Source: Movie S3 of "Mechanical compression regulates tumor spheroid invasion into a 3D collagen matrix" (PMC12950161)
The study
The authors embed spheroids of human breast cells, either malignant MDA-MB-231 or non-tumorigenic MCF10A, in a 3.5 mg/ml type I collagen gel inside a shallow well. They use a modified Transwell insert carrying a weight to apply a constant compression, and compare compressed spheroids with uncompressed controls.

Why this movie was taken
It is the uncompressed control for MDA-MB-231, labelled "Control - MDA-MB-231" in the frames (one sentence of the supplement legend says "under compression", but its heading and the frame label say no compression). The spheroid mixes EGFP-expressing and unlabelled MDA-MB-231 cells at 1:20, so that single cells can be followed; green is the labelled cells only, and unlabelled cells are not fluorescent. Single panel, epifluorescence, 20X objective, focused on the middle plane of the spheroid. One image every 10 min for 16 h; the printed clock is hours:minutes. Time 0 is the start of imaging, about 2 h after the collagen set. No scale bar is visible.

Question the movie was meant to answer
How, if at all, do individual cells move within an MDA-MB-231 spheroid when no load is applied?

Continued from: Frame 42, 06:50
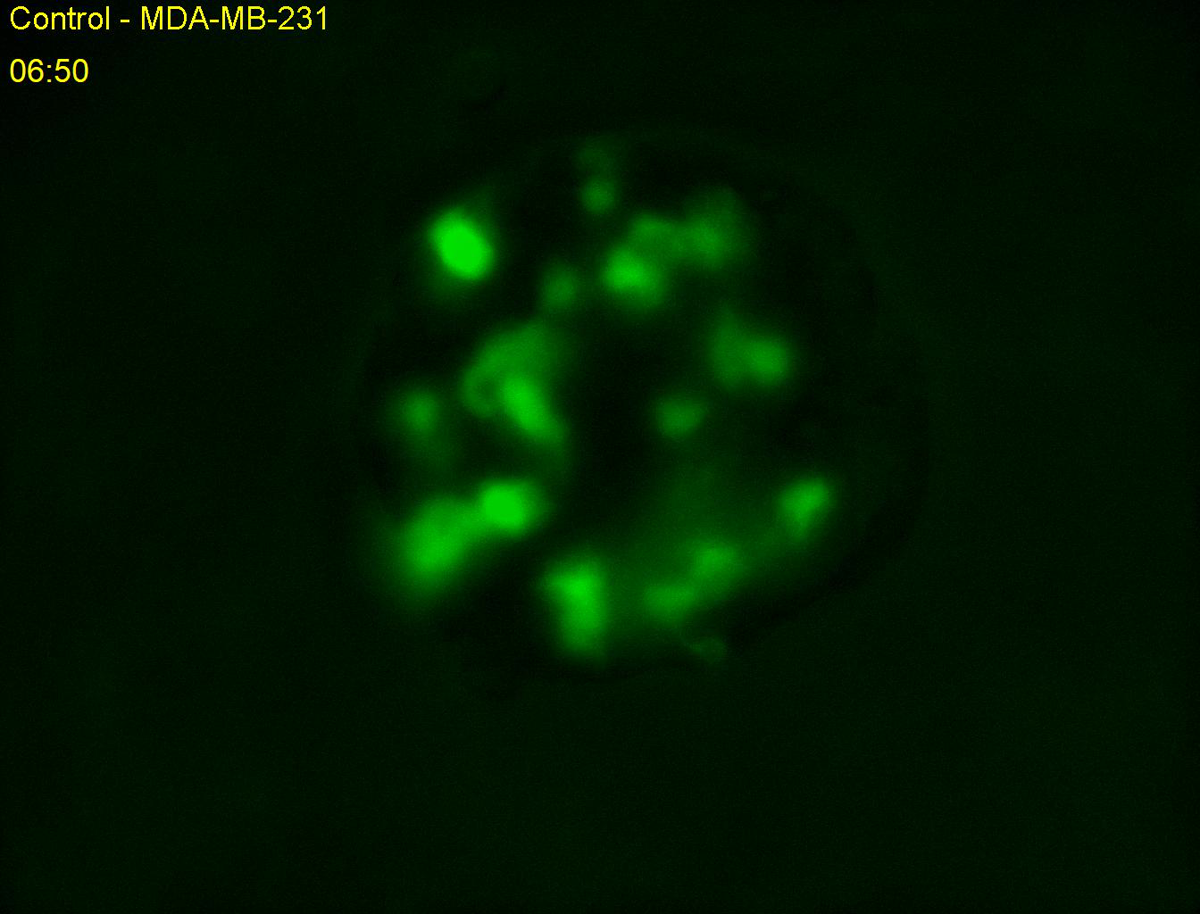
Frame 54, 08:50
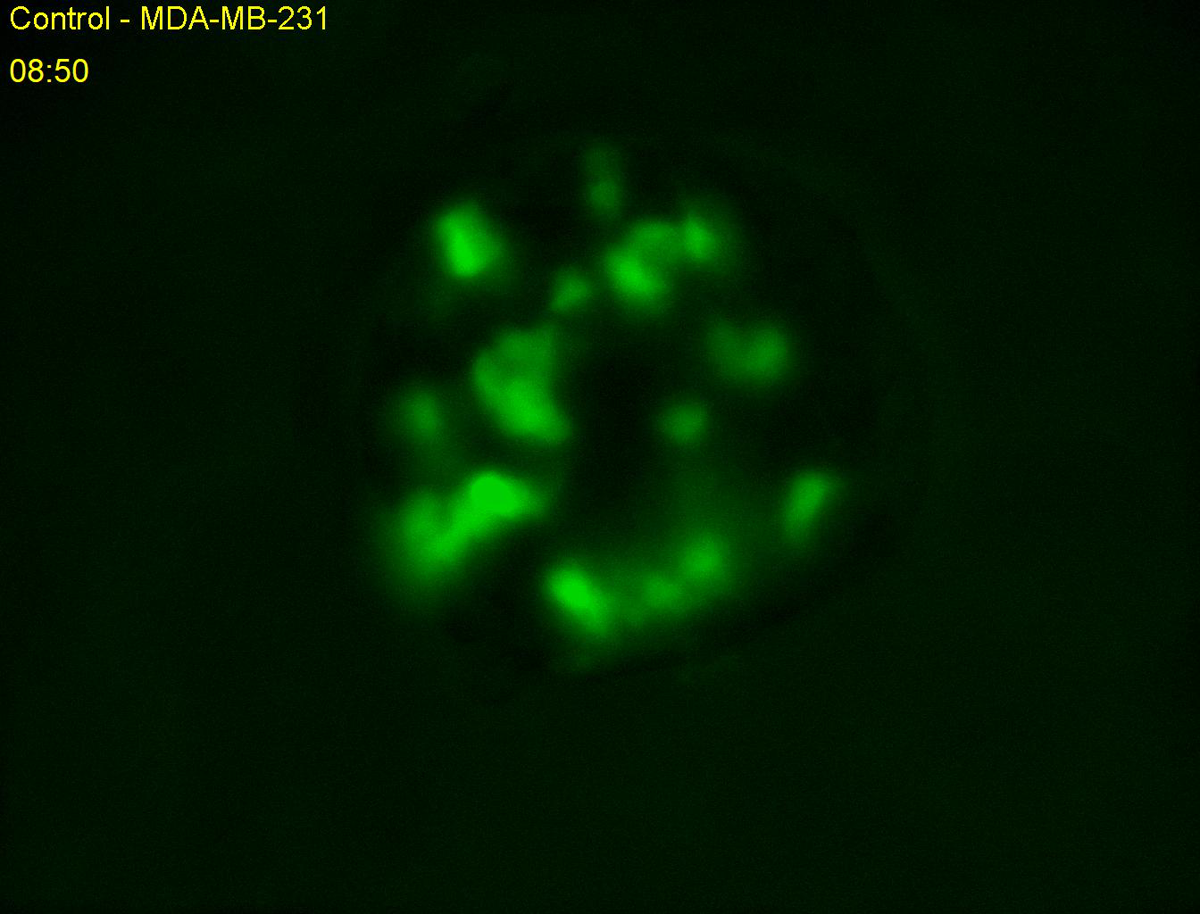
The elongated signal at the margin pulls inward, and one earlier inward move nears completion. The body lying end-on to the border keeps its stretched shape until about 07:50, narrows to a short tail pointing at the collagen by 08:10, then gathers most of its EGFP signal in an oblique inner body by 08:50. Myosin may have contracted a rear that had held on. But this outline took in a second border cell earlier, so that neighbour leaving focus would look much the same, and the bright inner body itself barely travels. Nearby, the curved remnant left by the previous inward-moving cell fades away, consistent with late rear retraction.

The reverse also occurs: the marginal cell that had pinched into two spots is again one continuous streak, which favours a single stretched cell over division and suggests that its transfer stalled. Another marginal cell lengthens along the border, then shortens back nearly in place. In the bright pair, the inner body extends a pointed process toward the core with little net advance.

Motility remains local and uneven, and no labelled cell has invaded the collagen.

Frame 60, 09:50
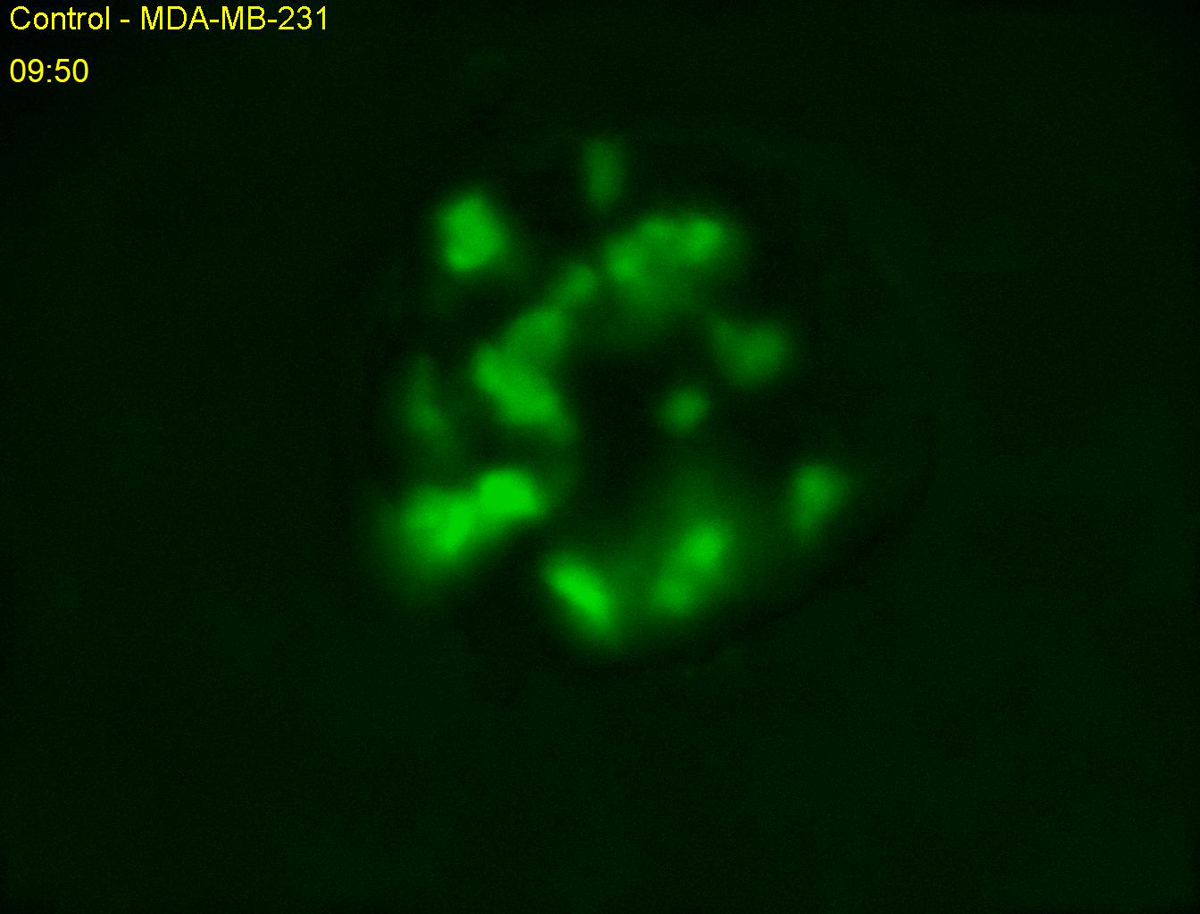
The MDA-MB-231 cells beside the core now rearrange by stretching and sliding along one another, with little overall advance. One labelled group there draws a broad flank into a point reaching a small neighbour by about 09:10–09:20. By 09:50 the group has narrowed into two lobes meeting at a shallow waist, while the small neighbour elongates along the same line. Protrusion between loosely held cells could produce this chain, but one cell stretching and two overlapping cells sliding apart remain hard to distinguish.

The small marginal cell, followed since the start and now a body width inside the border, changes abruptly: compact until 09:40, it dims and smears into a streak by 09:50. Sudden stretching, a quick change of depth or loss of its EGFP could each do this.

Nearer the opposite margin, two joined spots swing from a line roughly along the border into a compact oblique body pointing toward the core, probably through contraction or reorientation. In another group, a bright lobe fades steadily as the signal evens out along its neighbour, consistent with part of a cell moving in depth.

Beyond the common drift, the small cell at the core's edge barely travels, and the bright pair stays joined. No labelled cell has invaded the collagen.

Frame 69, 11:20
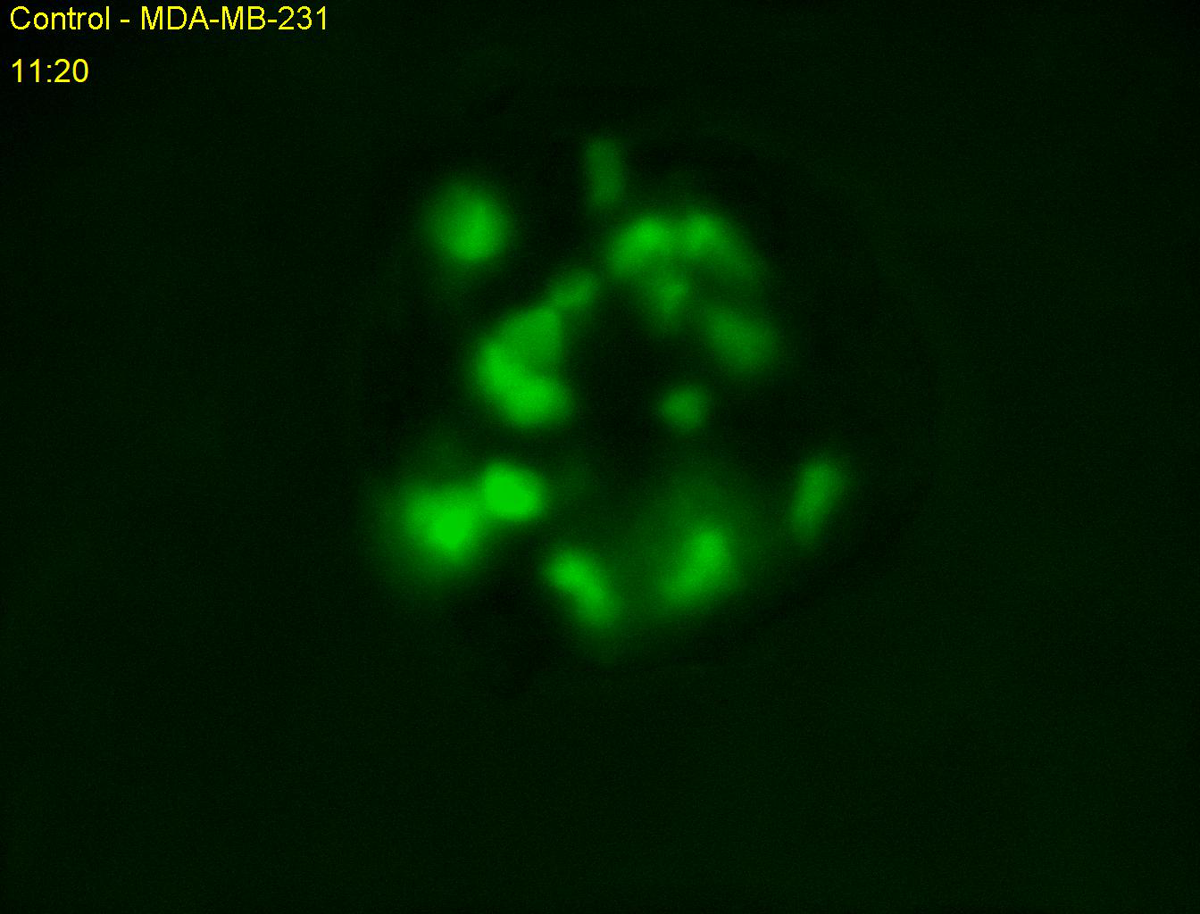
One MDA-MB-231 cell probably dies while its neighbours keep deforming. The small cell that began at the margin, smeared at 09:50, has lost nearly all its EGFP signal by 10:00 and does not return. No blurred halo replaces it, as simple defocus should leave, so membrane rupture and leakage of its EGFP is the likeliest cause; a fast move far out of plane is less likely but possible.

Beside the core, the lower cell of the two-lobed group withdraws its core-facing tip by about 10:40, and the group folds into a C. The faint curved strand next to it dims over the same period, which supports the earlier idea that it was that cell's process, now probably pulled in by myosin, though it may have left focus. Across the core, a broad labelled mass resolves into two bright lobes and a dimmer inner body, which sharpens by 11:20. This fits overlapping cells moving apart in depth. A neighbouring cell draws in its pointed tip and shifts slightly toward them.

A cell near the margin stays angular until 11:00, then is round and blurred by 11:20. Mitotic rounding is possible, but so is defocus; division is not visible. The small cell at the core's edge stays put, and no labelled cell has invaded the collagen. In transmitted light, a thin process does push into the gel beside the bright pair, its owner unclear.

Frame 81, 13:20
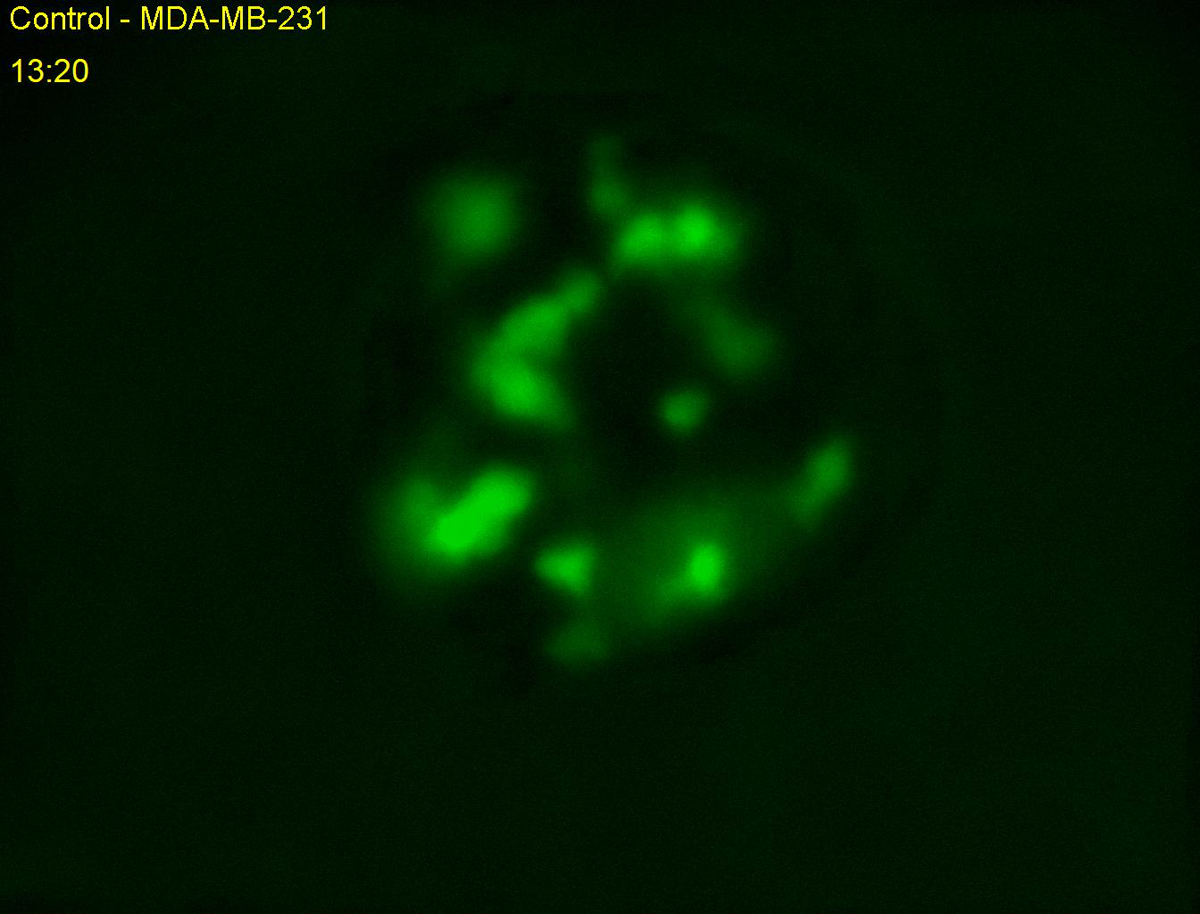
An elongated MDA-MB-231 body at the margin separates into two. It gathers its EGFP signal into a bright inner body by about 12:00, while its outer part dims; by 13:20 a gap divides a compact, angular body from a fainter one at the border. A second labelled cell lay at that place hours ago, before this outline covered it, so two cells parting is the better reading, although a rear still held by neighbours is possible. Across the spheroid, a dim marginal cell reaches inward, its signal shifting toward its inner end, where it meets a labelled group.

Elsewhere, motion still reverses. Another marginal cell throws a slender process inward at 11:30 and has pulled it back by 11:40, so some probing is faster than the frames can resolve. The small cell at the core's edge stretches, briefly reaches toward a neighbour around 12:40, then rounds up in place. The C-shaped group fills in, then lengthens again toward its small neighbour. The bright pair parts at a clear seam until about 12:40, then merges into one bar. The inner body that had sharpened by 11:20 fades by 12:20, probably moving in depth.

The rounded marginal cell stays round and blurs without dividing, which favours defocus over mitosis. No labelled cell has invaded the collagen.

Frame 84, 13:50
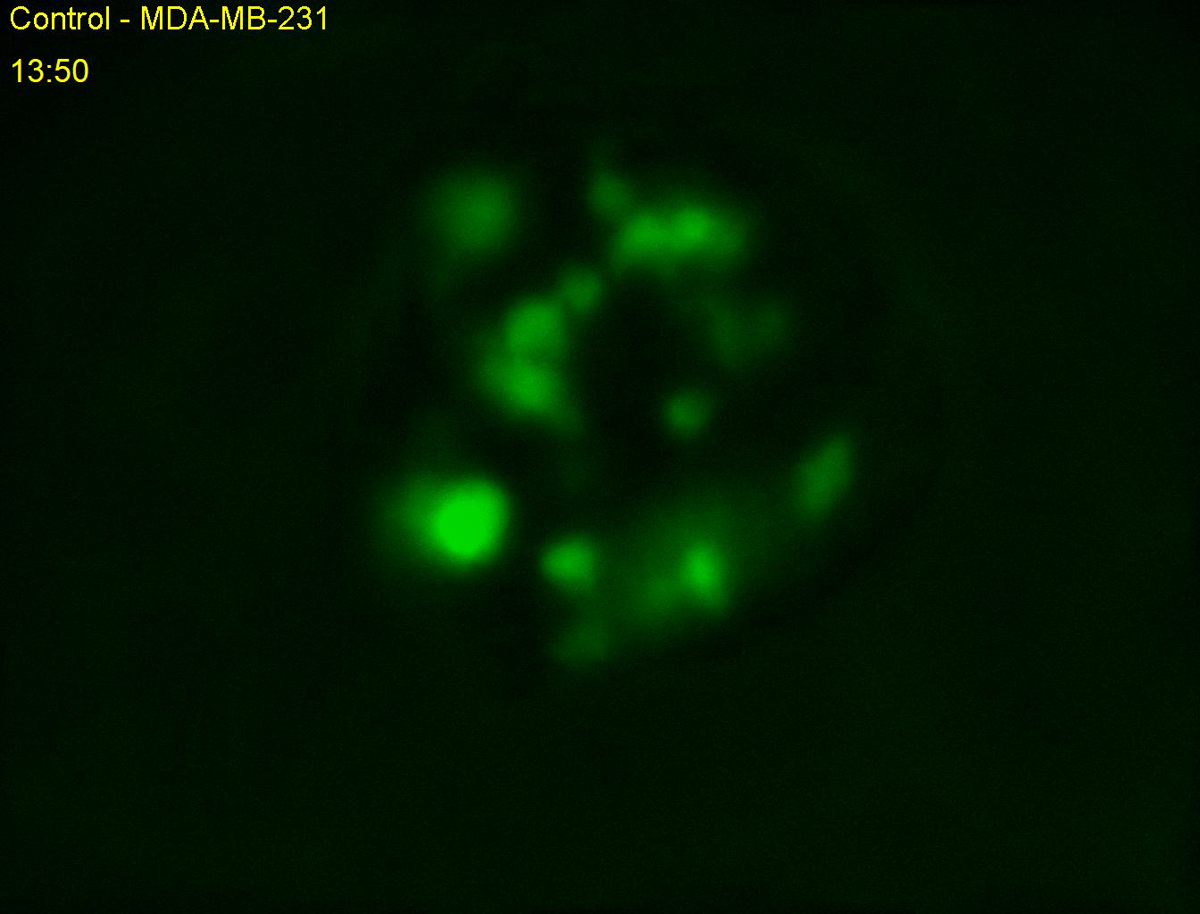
The bright pair of MDA-MB-231 bodies abruptly collapses into one round body. The bar shortens from its core-facing end by 13:30, becomes a thick oval by 13:40 and is a smooth sphere by 13:50. The sphere holds nearly all the EGFP that the two bodies had, and is about one and a half times as wide as the compact oval that the bright wedge-shaped cell formed earlier. It could be two cells piling over each other, or one large two-lobed cell contracting. Mitotic rounding, in which cortical actomyosin tension and internal pressure round a cell (PMC4148660), is possible but not shown, as no division is visible. The whole image dims by about a fifth in the same half hour, background included, so general fading is not biological, and the sphere's centre is too bright to show inner detail.

The cell that reached inward from the margin now rounds against its labelled neighbours as its outer tail fades, consistent with rear retraction. Beside the core, the C-shaped group's lobes part at a clearer seam, favouring separate cells. The dim body across the core fades more than the image as a whole and begins to divide into two patches, probably leaving focus. No labelled cell has invaded the collagen.

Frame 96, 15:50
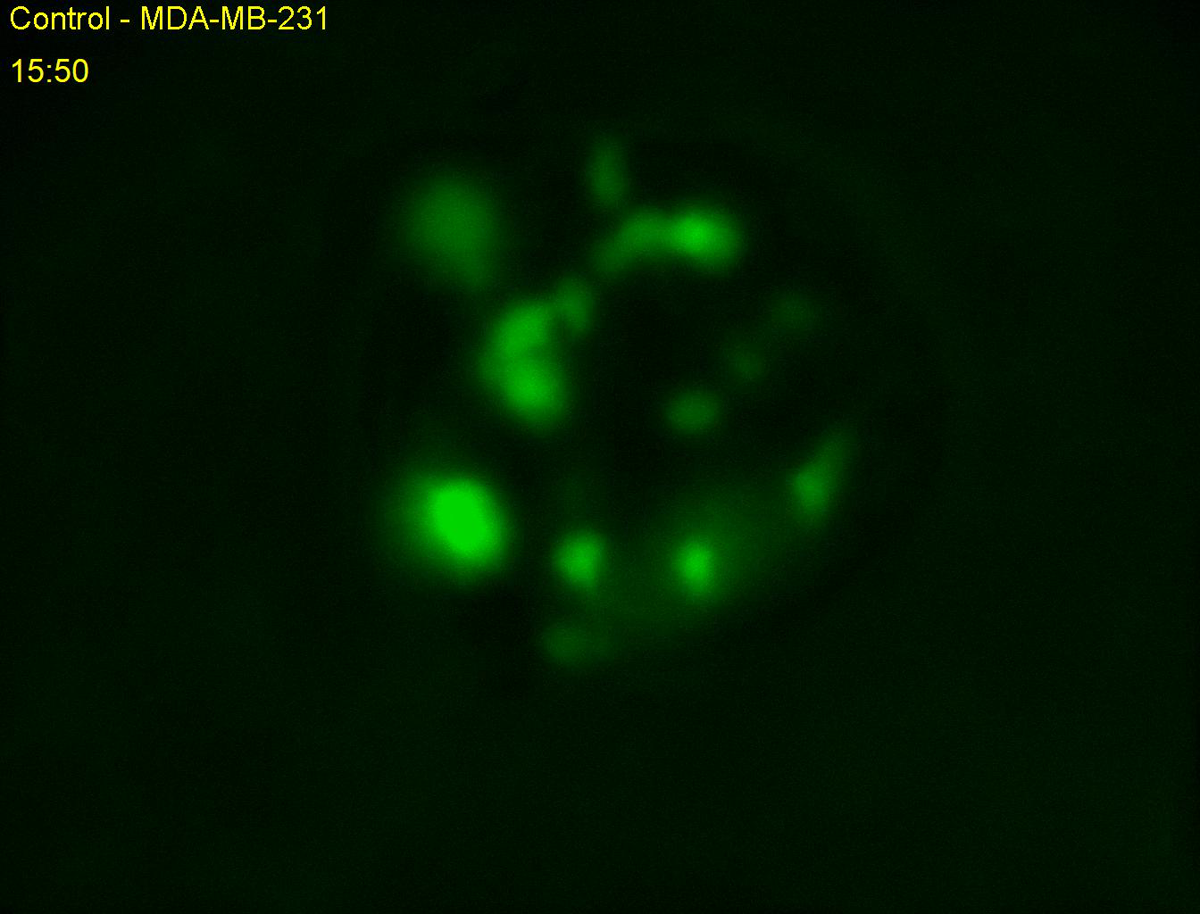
The MDA-MB-231 body that rounded from the bright pair loses its round shape without visibly dividing. It stays round until 14:10, becomes angular by 14:30 and is an oblique oval from 14:50 onward, with no furrow or pair of daughters. This weakens a mitosis reading in favour of transient contraction and respreading, or of two stacked cells shifting over each other, although its saturated centre or daughters stacked in depth could hide a division.

Elsewhere the cells polarize and retract. Along one margin, a streak gathers into a body with a thin trailing process. Across the spheroid, a two-lobed bar slowly concentrates its signal at one end, leaving a narrow curved tail, while the small cell beside it separates and lengthens toward the border. Beside the core, the C-shaped group withdraws its core-facing tip and its seam softens. Protrusion and myosin-driven retraction probably power these changes. The dim body across the core is now two faint spots, and the fainter body at the border persists, as a separate cell would.

The small core-edge cell merely stretches in place. After almost 16 hours unloaded, motility remains individual, uneven and often reversible, and no labelled cell has clearly invaded the collagen.

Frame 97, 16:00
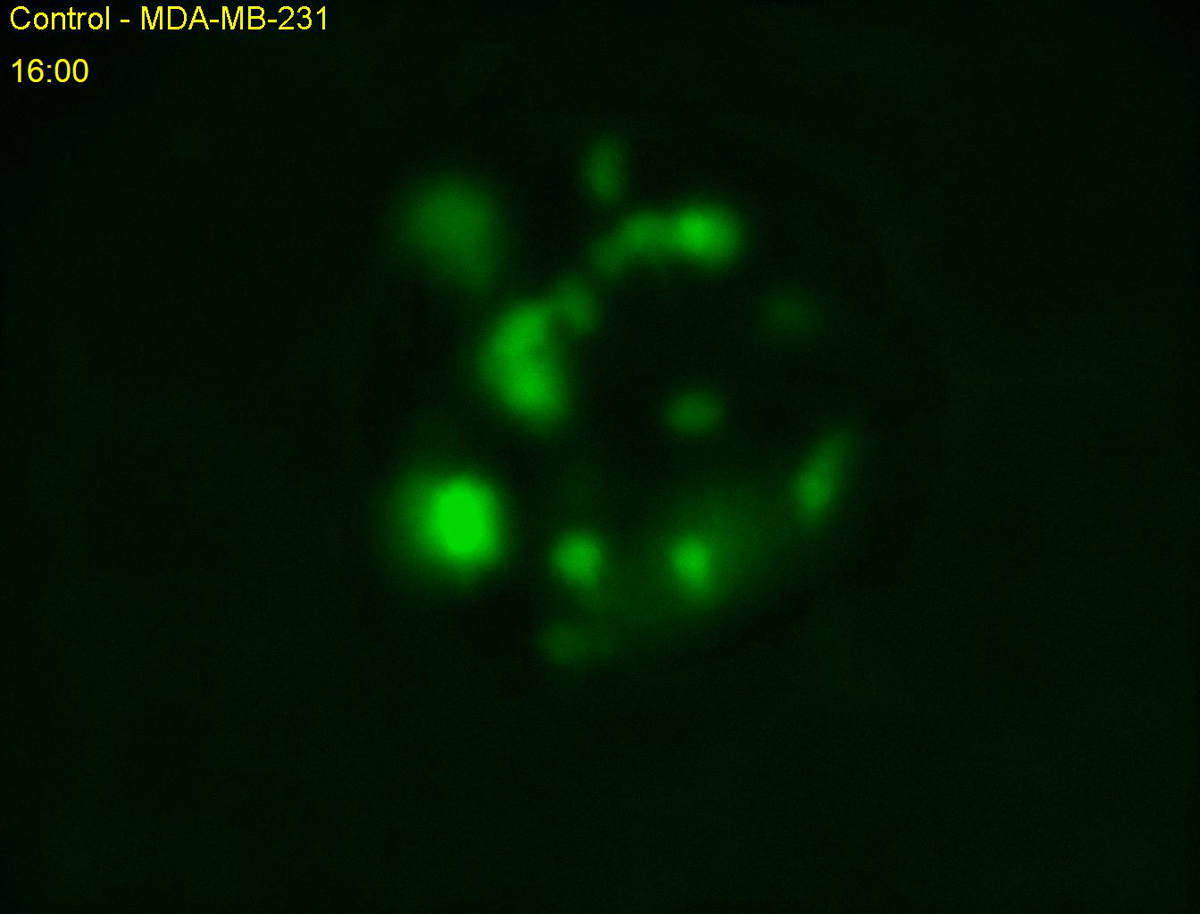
The MDA-MB-231 cells end the movie as they began it, reshaping within ten minutes while largely keeping their places. The very bright body turns from an oblique oval to an upright, blockier shape, still with no furrow, so it is probably respreading or two stacked cells shifting. The marginal cell with a trailing process becomes a more even spindle, as if its contents were redistributing along its length, and the seam in the C-shaped group softens further, leaving its cell number unresolved. A faint spot beyond the core-edge cell vanishes, probably a process withdrawn or a cell leaving focus.

Over 16 hours without load, the labelled cells move individually: they stretch, slide past neighbours and retract, with occasional inward transfers from the margin but many reversals. Weak cell contacts and actomyosin activity probably explain this. No labelled cell visibly invades the collagen in this plane. Transmitted light on the same spheroid shows the border pushed outward and bulging in places, but no unlabelled cell leaving it either.

